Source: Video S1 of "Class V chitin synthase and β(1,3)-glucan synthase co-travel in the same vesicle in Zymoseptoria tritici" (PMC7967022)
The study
The authors tag two cell wall-forming enzymes, a class V chitin synthase (ZtChs5) and a putative β(1,3)-glucan synthase (ZtGcs1), at native levels in the wheat pathogen Z. tritici. They image them in living hyphae to learn where they are and how they are delivered.

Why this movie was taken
To view both enzymes at once in a living hypha of strain IPO323_G3Chs5_C3Gcs1, with no drug treatment mentioned. Left panel: ZtChs5 carrying three eGFP copies, in grey. Middle: ZtGcs1 carrying three mCherry copies, in grey. Right: merge, ZtChs5 green and ZtGcs1 red. Both channels were acquired simultaneously through a dual-view imager; the methods say hyphal cells were photobleached before such imaging. The printed clock runs from 00.000 to 09.809, apparently seconds (unit not printed). Scale bar 2 µm. The file caption gives no detail, and the orientation of the hypha is not stated.

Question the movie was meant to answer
How do the ZtChs5 and ZtGcs1 signals behave over time in the hypha, and how do their positions relate to each other?

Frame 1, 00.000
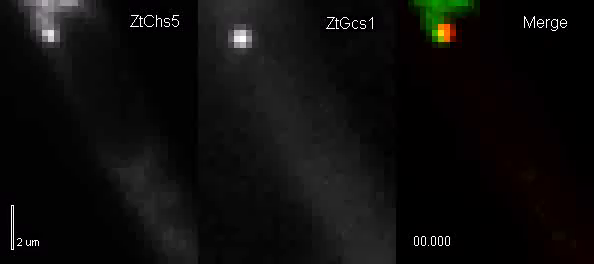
A *Zymoseptoria tritici* hypha builds its wall with membrane-embedded enzymes: ZtChs5, a class V chitin synthase, and ZtGcs1, which probably makes β(1,3)-glucan, the other main structural polymer. Such synthases act at the plasma membrane, so they must be carried there in secretory vesicles. In *Ustilago maydis*, related enzymes share vesicles moved over long distances by motors along microtubules, with myosin-5 on actin also contributing. Both enzymes are tagged at native levels here, so the movie can ask whether the two travel as one cargo in this fungus or are delivered separately.

At the start, the visible hyphal stretch is nearly empty of discrete signal, with only faint diffuse cytoplasmic fluorescence, probably because it was bleached so that carriers entering from unbleached cytoplasm stand out. ZtChs5 is concentrated in a mass at one end of this stretch, perhaps an unbleached region or an enzyme-rich apex; the frame cannot decide. At its margin, ZtChs5 forms a compact spot, and ZtGcs1 forms a single bright spot at almost the same place. Their partial overlap fits one carrier holding both enzymes, but the offset of about one pixel could be imperfect channel alignment or two neighbouring structures. Joint movement would be the stronger test.

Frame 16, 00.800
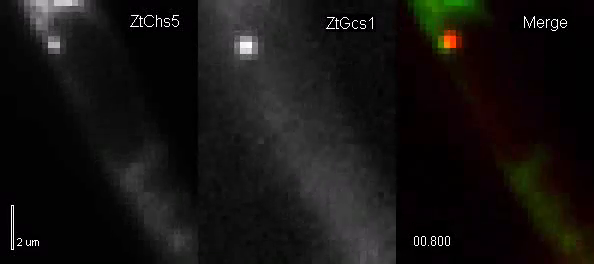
The two synthases begin to shift together, which favours one carrier holding both over two structures that happened to be neighbours. The ZtChs5 and ZtGcs1 spots both move about 0.4-0.5 µm away from the ZtChs5-rich mass, along the same side of the hypha. They creep forward at first, then take a larger step between 0.6 and 0.8 s. Their small offset persists with no progressive separation, as expected if it comes mostly from channel alignment.

A motor probably pulls a vesicle along a cytoskeletal track, with the slow start reflecting tethering or intermittent motor engagement. However, the shift is only one to two camera pixels, so confined diffusion or cytoplasmic drift remains possible; a longer directed run would be more telling. The ZtChs5 spot looks dimmer as it clears the bright mass, but less overlapping signal or bleaching could explain this without loss of enzyme. The faint ZtChs5 farther along the hypha stays in place, and its brightening in the merge probably reflects display scaling rather than new delivery.

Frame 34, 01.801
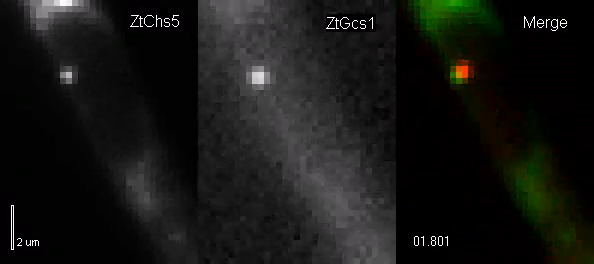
The carrier now makes the longer directed run that was missing before, so motor-driven transport becomes much more likely than confined diffusion or drift. ZtChs5 and ZtGcs1 travel together about 1.5 µm in 1 s, away from the ZtChs5-rich mass and along the same side of the hypha. They advance roughly 0.3 µm every 0.2 s, with no clear pause or reversal, while the mass itself stays put.

About 1.5 µm/s is within the range known for microtubule motors carrying cargo in other fungi, so kinesin or dynein is a good guess, but the track is not labelled and myosin-5 is not excluded. Because the hypha's orientation is unknown, the motor cannot be inferred from direction.

The small offset persists throughout the run, strengthening the case for one shared vesicle viewed through slightly misaligned channels. ZtChs5 brightness at the spot fluctuates and recovers, so the earlier dimming was not lasting enzyme loss. The diffuse ZtChs5 ahead shifts slightly in shape but releases no distinct carrier.

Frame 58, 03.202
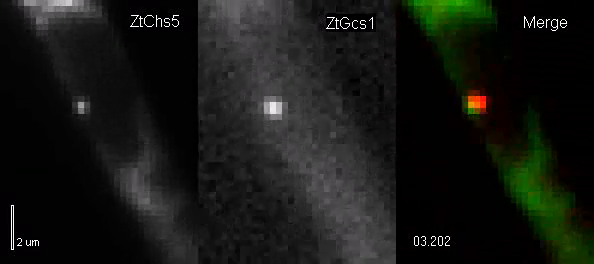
The carrier pauses briefly, then resumes its run in the same direction, as expected of a motor that stalls or rebinds its track. ZtChs5 and ZtGcs1 both stay almost still for about 0.2 s, then advance together about 1.5 µm in 1.2 s along the same side of the hypha, slightly slower than before. The two enzymes sharing both pause and restart further supports one carrier. ZtChs5 dims midway and partly recovers while ZtGcs1 stays bright; small focus changes or noise could explain this, and neither enzyme visibly leaves.

The diffuse ZtChs5 ahead sharpens into a concave edge around the dark stretch, with a thin strip extending back along the opposite side. This suggests a large organelle, probably a vacuole, confining cytoplasm to the hyphal periphery, which could also keep the carrier near the side. The emptiness first attributed to bleaching may therefore be partly structural, though focus drift could also alter this outline.

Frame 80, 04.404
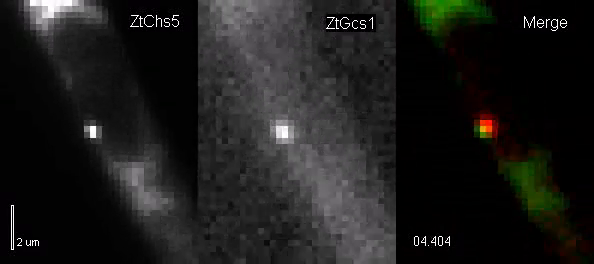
The carrier runs again and then stalls, with both enzymes obeying the same stop. ZtChs5 and ZtGcs1 advance together about 1.3 µm in 0.8 s along the same side of the hypha, then make no further progress for the last 0.4 s and slip back by about 0.1 µm. The moving phase is about 1.6 µm/s, close to the first run, so the slower average here comes from the stop rather than from a slower motor.

This second, longer pause comes beside the dark stretch, still about 1.5 µm short of the main body of diffuse ZtChs5 ahead, so that denser cytoplasm is probably not what stopped the carrier. The motor may have let go of its track, met a local obstacle or been opposed by another motor; the frames cannot separate these, and neither enzyme leaves the stalled spot.

ZtChs5 dims during the run and is brightest while stalled, but its distant mass also brightens at the end, so focus or display scaling is likelier than enzyme gain. The dark stretch persists although its edge keeps changing shape, consistent with a vacuole but not proof.

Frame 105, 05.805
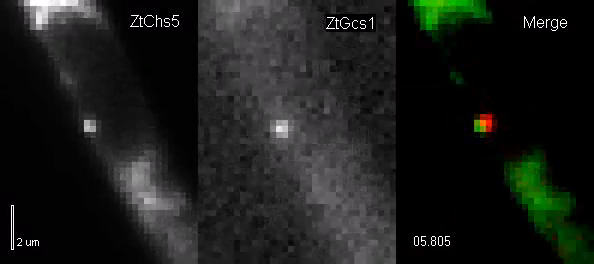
The carrier makes no forward progress, so the earlier stop has become a stall of about 1.8 s in all, but it is not fully parked. ZtChs5 and ZtGcs1 creep slowly backward together along their path, at about 0.15 µm/s, and have slipped roughly 0.3 µm since the stop began. The near end of the dark stretch does not shift the same way, so drift of the whole hypha is an unlikely cause.

This slip is about ten times slower than the runs, and its steadiness differs from the irregular wandering expected of a freely diffusing vesicle. The carrier is probably still held, perhaps by a motor being pulled backward by an opposing motor, by a slowly sliding track or by slow local cytoplasmic flow; the frames cannot separate these. A rigid tether at the plasma membrane fits less well, and both signals remain compact, with no spread or sudden loss to indicate fusion. Both spots look somewhat dimmer at the end, which bleaching, focus or a sub-pixel shift could explain.

The diffuse ZtChs5 ahead changes shape without a matching displacement of the carrier, so bulk movement there is not obviously carrying it. The faint ZtChs5 patch behind was already present and lacks a matching ZtGcs1 spot, so it is not convincing as a second carrier.

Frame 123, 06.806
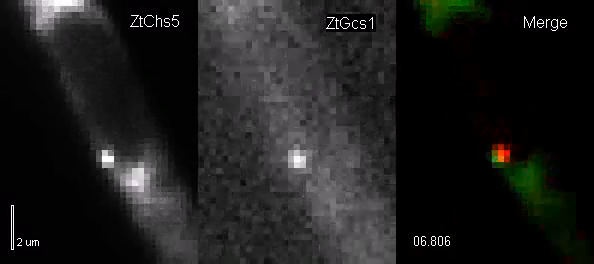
The carrier ends its stall and slow backward slip and runs on in its original direction, so the roughly 1.8 s stop was reversible and did not end in fusion with the plasma membrane. ZtChs5 and ZtGcs1 restart together and cover about 1.6 µm in 1 s along the same side of the hypha, with no clear pause. Matching the earlier moving speed suggests that the same kind of motor re-engaged, or that an obstacle or an opposing pull was released; the frames cannot say which. Both enzymes stay compact and closely paired after this second stop, further evidence for shared transport.

The carrier now reaches the edge of the diffuse ZtChs5, passing alongside the dark stretch's end, so this region did not bar its path. A brighter ZtChs5 patch appears within that region at the end, but it lacks a matching ZtGcs1 spot and could be cytoplasm changing shape. ZtChs5 at the carrier also brightens in its own channel while ZtChs5 dims overall in the merge, so display scaling prevents reading either as enzyme gain or loss.

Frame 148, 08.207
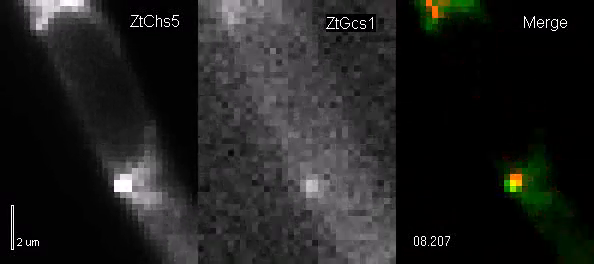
The carrier keeps moving in its original direction but unevenly: ZtChs5 and ZtGcs1 advance together about 1.4 µm in 1.4 s along the same side of the hypha. They move steadily until 7.4 s, creep little more than a pixel until 8.0 s, then step forward again. This averages about 1 µm/s, slower than earlier runs, so the motor probably meets more resistance or engages intermittently where denser cytoplasm meets the end of the suspected vacuole. Some cytoplasmic movement could contribute, because the diffuse ZtChs5 beside the carrier also changes shape.

The brighter ZtChs5 patch ahead quickly loses its compact form, which favours shifting cytoplasm over a second carrier.

ZtGcs1 at the carrier dims while ZtChs5 stays bright. Bleaching of mCherry is likelier than selective enzyme loss, since no ZtGcs1 is seen leaving, and the overlapping diffuse ZtChs5 may add to the spot's brightness. ZtGcs1 also becomes more apparent in the distant ZtChs5-rich mass, perhaps because of display scaling, so this does not establish new enzyme there.

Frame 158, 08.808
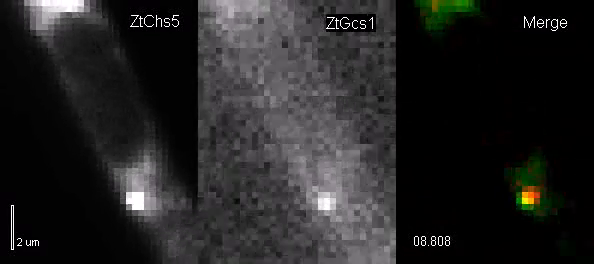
The carrier speeds up again after its slow stretch. ZtChs5 and ZtGcs1 advance together about 1 µm in 0.6 s, or roughly 1.6 µm/s, in the original direction with no clear stop. This matches the earlier runs, so the slowing was temporary, probably a brief obstruction or weak motor engagement near the end of the suspected vacuole.

The carrier now leaves much of the local diffuse ZtChs5 behind it, while the ZtChs5 ahead fades. Active movement past this cytoplasm explains the run better than bulk flow, although a changing focal plane could also alter the haze. A bright ZtChs5 extension beside the carrier at 8.4 s is gone by 8.6 s, without a separate ZtGcs1 spot, so it is not evidence of a second vesicle or of splitting.

ZtGcs1 at the carrier looks brighter again, but its haze and noise across the field rise too, so much of this is display scaling. Relative to the noise, the spot remains well below its level before the slow stretch, so gradual mCherry bleaching still explains the overall dimming best. Both enzymes remain compact and paired, with no sign of fusion or sorting apart.

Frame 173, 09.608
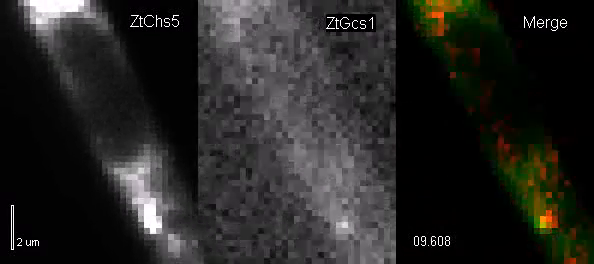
The carrier keeps running past the suspected vacuole without stopping. ZtChs5 and ZtGcs1 advance together about 1.3 µm in 0.8 s in the original direction, or roughly 1.6 µm/s, close to the earlier runs. The dark stretch's edge stays nearly fixed, so drift of the whole hypha does not explain this movement, and a motor remains the best guess.

ZtChs5 now also forms an elongated streak behind the carrier, brightest next to it. This could be cytoplasm drawn out beside the vacuole or other ZtChs5-containing membranes, so some local flow may assist the motor, which makes my earlier contrast with bulk flow too strong. A small ZtChs5 patch appears about 1.3 µm ahead at the end without a clear matching ZtGcs1 spot, so it cannot be counted as a second co-carrier.

ZtGcs1 at the carrier dims, while faint ZtGcs1 becomes more apparent along the hypha in the merge, where display scaling amplifies noise. The carrier's ZtGcs1 stays compact and paired with ZtChs5, so neither fusion nor enzyme release is evident.

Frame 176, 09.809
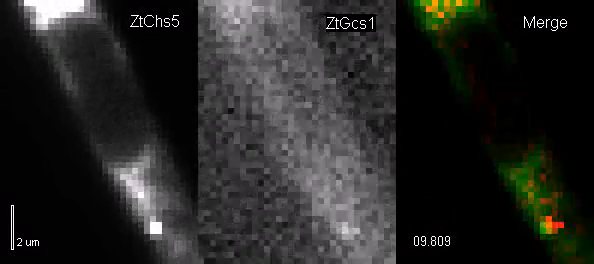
The carrier is still moving as the movie ends, with ZtChs5 and ZtGcs1 stepping forward together by about 0.2-0.3 µm. That is little more than a pixel, so it fits the ongoing run but cannot show a change in speed.

ZtChs5 at the carrier is again a compact spot, set apart from the streak behind it. The streak is therefore more likely neighbouring cytoplasm or membrane than part of the vesicle. The ZtChs5 patch ahead has faded into haze, which further weakens it as a second carrier. ZtGcs1 looks dimmer and slightly spread to one side of ZtChs5, but its weak signal and a pixel-scale offset do not show the enzymes separating.

Over 9.8 s, both enzymes have advanced a net distance of roughly 10 µm, sharing fast runs in one direction, stops, restarts and the slow backward slip of the long stall. This strongly supports co-transport, probably in one motor-driven vesicle. The movie does not identify the motor or show fusion, so where the enzymes are delivered remains open.

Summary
The hypha moves two wall-building enzymes, ZtChs5 and ZtGcs1, together along its length, probably in one motor-driven secretory vesicle. At 0.0 s the paired spot lies at the margin of a stationary ZtChs5-rich mass. It creeps forward, then from about 0.8 s runs along one side of the hypha at roughly 1.5 µm/s, with a brief pause near 2 s. From about 4.0 to 5.8 s it stalls beside a dark stretch, probably a vacuole, and slips slowly backward by about 0.3 µm. It then restarts in the original direction, slows between about 7.4 and 8.0 s near the end of that stretch, and speeds up again until the movie ends at 9.8 s. The net distance is about 10 µm, with no fast run in reverse. The repeated return to a similar speed fits a motor on a cytoskeletal track, though neither is labelled. The spot stays compact throughout, so I saw no fusion with the plasma membrane and no delivery of enzyme. ZtGcs1 dims gradually relative to noise, most simply by mCherry bleaching.

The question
ZtChs5 and ZtGcs1 form a moving spot together and share its runs, stops, restarts and even its slow backward slip. Their offset of about a pixel never grows steadily, which fits one carrier seen through slightly misaligned channels. The pairing is clear at 0.0, 3.2, 5.8 and 8.8 s; at 9.8 s ZtGcs1 is weak, so pairing there is less certain. The movie answers clearly for this carrier: the enzymes travel together. This resembles *Ustilago maydis*, where such enzymes are co-delivered, rather than *Neurospora crassa*, where chitin and glucan synthases use separate carriers [PMC7389182]. For the hypha as a whole it answers only partly, because one carrier is followed. Diffuse ZtChs5 lacks comparably strong ZtGcs1, and one shared vesicle cannot be separated from two tightly attached ones.

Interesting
1. The carrier stalls for about 1.8 s, and both enzymes slip back together at about 0.15 µm/s, a tenth of the running speed, before it restarts forward. The slip is clear in both channels although it totals only about a pixel; its cause is unknown. Opposing motors, a sliding track or slow local cytoplasmic flow could produce it. Imaging the carrier with labelled microtubules, actin and motors, then in motor mutants or with depolymerizing drugs, would separate these.

2. The dark stretch, edged by ZtChs5 haze at 8.8 and 9.8 s, may be a vacuole that confines traffic to a thin layer of peripheral cytoplasm. It largely excludes ZtChs5, while faint haze in the ZtGcs1 channel runs through it, perhaps as autofluorescence or out-of-focus signal. I am moderately confident that it is an organelle, less that it guides or slows the carrier. A vacuole dye with tracking of many carriers would test both.

3. The carrier moves away from the ZtChs5-rich mass. If that mass is the apex, the carrier is moving away from the tip, perhaps for recycling or two-way traffic; if it is unbleached cytoplasm, this could be ordinary delivery. Speed does not help: in *Aspergillus nidulans*, chitin synthase carriers move at about 1.6-1.7 µm/s both toward and away from the tip [PMC4425547]. Imaging the whole hypha with tip and microtubule plus-end markers would settle the direction.

